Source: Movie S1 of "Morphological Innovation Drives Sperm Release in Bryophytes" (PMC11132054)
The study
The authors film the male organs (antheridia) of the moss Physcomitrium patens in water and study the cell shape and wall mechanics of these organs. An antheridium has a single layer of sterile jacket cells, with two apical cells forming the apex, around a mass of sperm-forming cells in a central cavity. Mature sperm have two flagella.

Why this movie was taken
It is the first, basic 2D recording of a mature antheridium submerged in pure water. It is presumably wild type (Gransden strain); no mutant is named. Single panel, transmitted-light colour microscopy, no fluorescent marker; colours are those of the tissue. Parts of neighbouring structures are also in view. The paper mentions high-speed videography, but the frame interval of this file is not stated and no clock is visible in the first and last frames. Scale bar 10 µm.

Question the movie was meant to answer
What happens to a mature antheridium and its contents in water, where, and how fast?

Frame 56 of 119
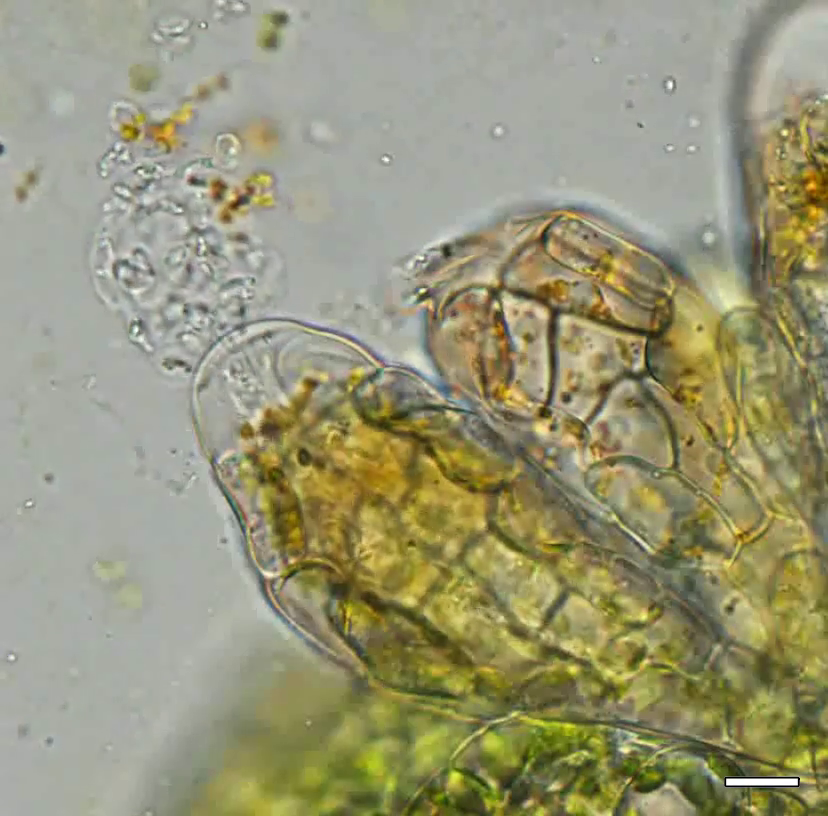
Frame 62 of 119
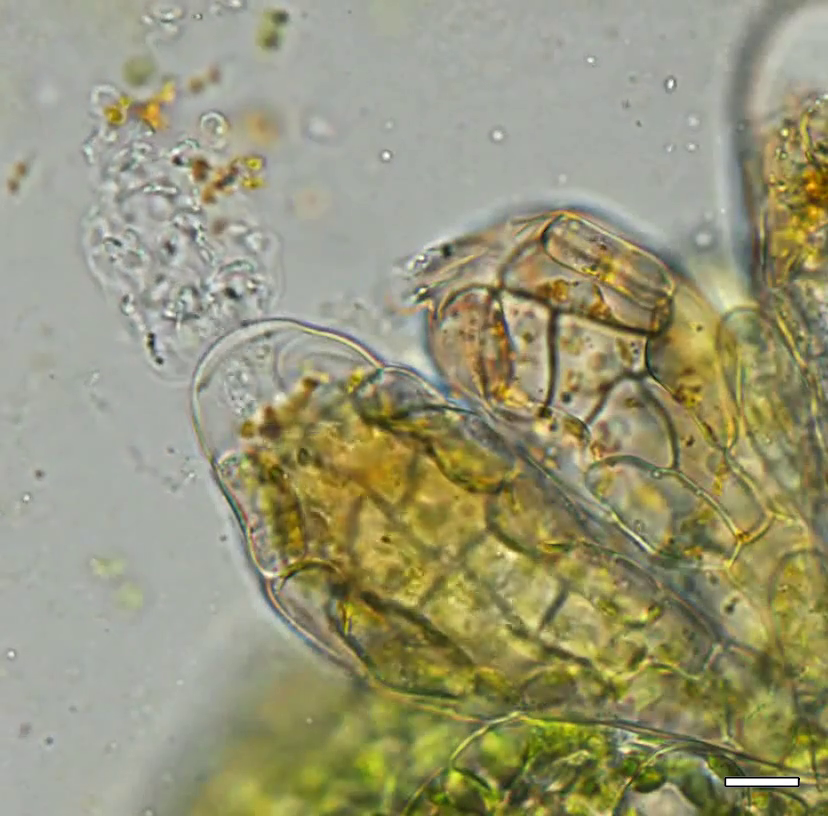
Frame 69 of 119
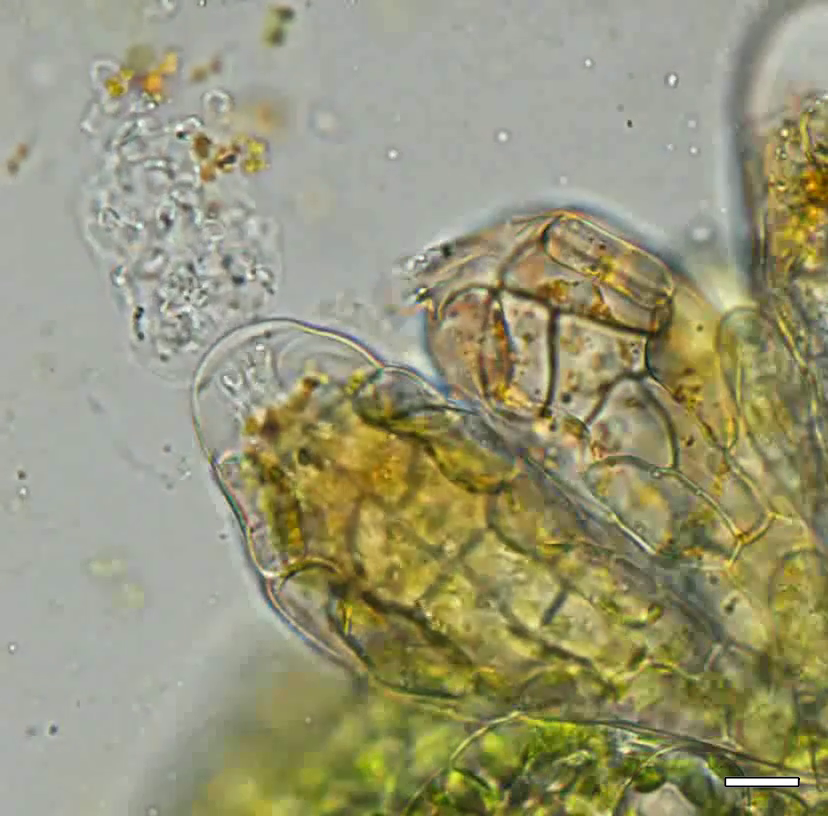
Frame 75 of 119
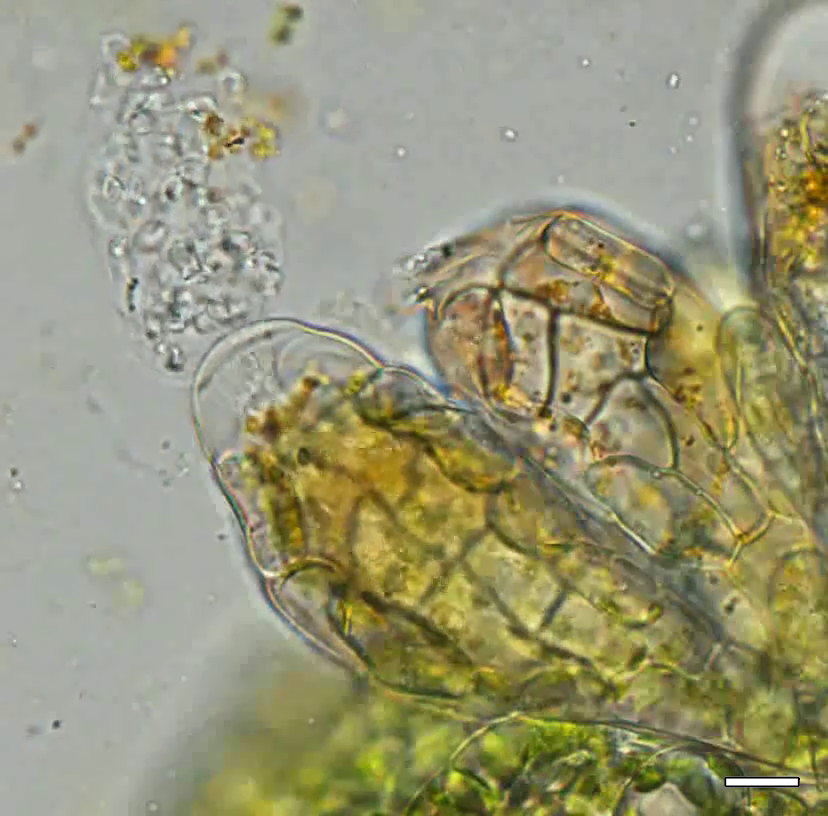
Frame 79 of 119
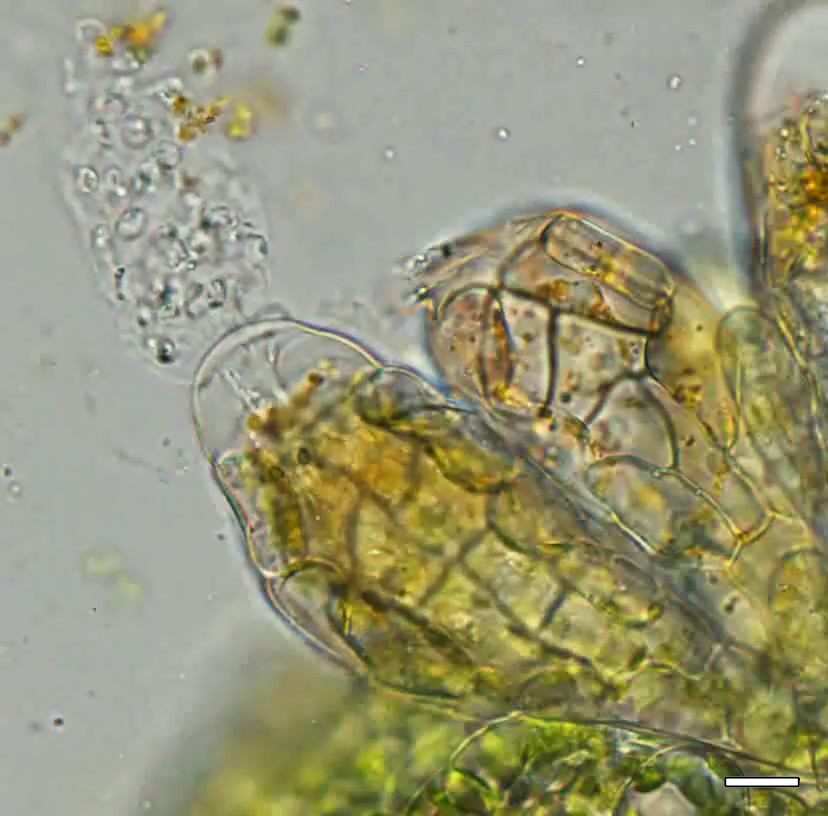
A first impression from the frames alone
The cavity falls still from base to tip while the jacket keeps its shape, so the lost volume must be replaced. Seen: according to the notes' motion measurements, streaming covers the whole cavity at about frames 55-72 and then retreats toward the tip, until only the last 12 µm or so moves. The contact sheets show the jacket outline holding while its cell network stands out more clearly. Inference: wall recoil is too small to expel the mass. Water entering through the jacket or base, or a matrix swelling behind the sperm, probably pushes like a piston from the base. Which of these replaces the volume is not explained by the background. Stalled contents or collapse along the viewing axis remain possible.

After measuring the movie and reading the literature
Moss sperm keep leaving after visible wall recoil
In the one bursting moss male organ that could be followed (1 of 1), the visible walls moved inward within about two video frames, but contents kept leaving for roughly 100 more, with movement spreading from mouth to base and then dying away from base to mouth; what fills the emptied space was not seen.

The decisive tests of the mechanism could not be run: no dye in the bath, no optical sections during outflow, and no usable volume budget. What follows rests on one organ in one movie; none of the four other movies can repeat it.

The observation holds. Motion inside the antheridium spreads from mouth to base, from about 31 um at frame 15 to 65 um at frames 63-69, then withdraws to 18.5 um by frame 117. Neighbouring tissue stays at background. The withdrawal looks like departure, not stalling: tracks run mouthward along the retreating edge, and the still image near the base is replaced once and then stays fixed. Stillness alone proves nothing, because the packed base was equally still early on, and texture contrast does not fall at the end.

The claim that the jacket keeps its shape needs correcting. Width drops 0.3-1.0 um between frames 6 and 7 on four of five lines (the fifth lost its match); later change is no larger than drift in a neighbouring organ. In the one cell profiled, both walls shift inward and are nearly finished by frame 8. At the paper's 15 frames per second, inferred for this file, that is about 0.13 s against about 7 s of outflow.

The source paper already gives much of the answer. Jacket cells swell 14.8 % and bulge inward, the cavity loses 46.5 % and the antheridium 19.9 %. Those numbers still leave about half the cavity after its contents have gone, so fluid must fill it. I did not find this discussed.

My explanation, about 55 % likely, is that recoil and bulging give the burst, while water entering the cavity or swelling the mass replaces the rest. The early phase suits loosening from the mouth rather than a piston at the base; the late phase looks like a plug leaving. Against this, the rear later moves as fast as or faster than the front, the profiled cell did not visibly thicken, no inflow was seen, and plume speed outside did not follow flow inside. Continued bulging along the viewing axis remains a serious rival, about 35 %.

Fast-then-slow release in this species is in print (PMC5424408). What is left is the sequence inside the cavity and the mismatch with visible wall timing. Older moss papers were not available. Fast optical sections with dyed water would decide.

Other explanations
1. Continued bulging or collapse along the viewing axis supplies most of the volume during outflow: about 35 %. For: the paper's stacks show inner walls bulging in both planes, cavity -46.5 %, antheridium -19.9 % (Fig 1). Against: walls visible in plane stop by about f8, and before/after change is similar in both planes (Fig 1w). Not excluded, because one focal plane and one profiled cell cannot show it.
2. Contents stall in the quiet base: about 7 %. For: the base was equally still while packed (0.6-0.7 at f17-24), and texture contrast does not fall when it goes quiet. Against: mouthward tracks and one-time replacement of the static image. Some remnants are possible.
3. Drift, focus or compression artefact: about 2 %. Controls argue against it.
4. Sperm swimming out on their own as the bulk transport: about 1 %. The stream is coherent, and the paper places free swimming after release.

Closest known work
Nearest opened: PMC5424408. Same species; after apical cell rupture 'the bulk of the sperm mass is rapidly discharged, followed by a slow flow of the remaining sperms'. Same: fast then slow release. Left as new: the sequence of motion inside the cavity and the timing of visible walls against outflow, in one organ.
PMC11132054 (source, opened): same process, before/after geometry and early speed; not the sequence.
Other hits were seen as titles and openings only, and none of them was about discharge mechanics. Older moss literature, including Paolillo on Funaria, was not available; novelty against it is untested.

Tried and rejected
Backflow as the refill route: a baseward kymograph streak (f25-45) was not matched by sustained baseward flow; the map gave two isolated baseward windows in f63-72 (match 0.28 and 0.58).
Outflow rate from the plume outside: speed rises to 0.9-1.2 um/frame at f88-103, just when flow inside at 22-62 um is about 0; drift of the freed mass is therefore mixed in, and it was not used as flux. Plume area: mask hit the region limits, widths unreliable, so no volume budget.
Emptiness by texture contrast or brightness: no consistent fall.
Jacket bulging in as the clearing edge passes: suspected in a check, not resolved in a check.
S4 as a repeat: too short.

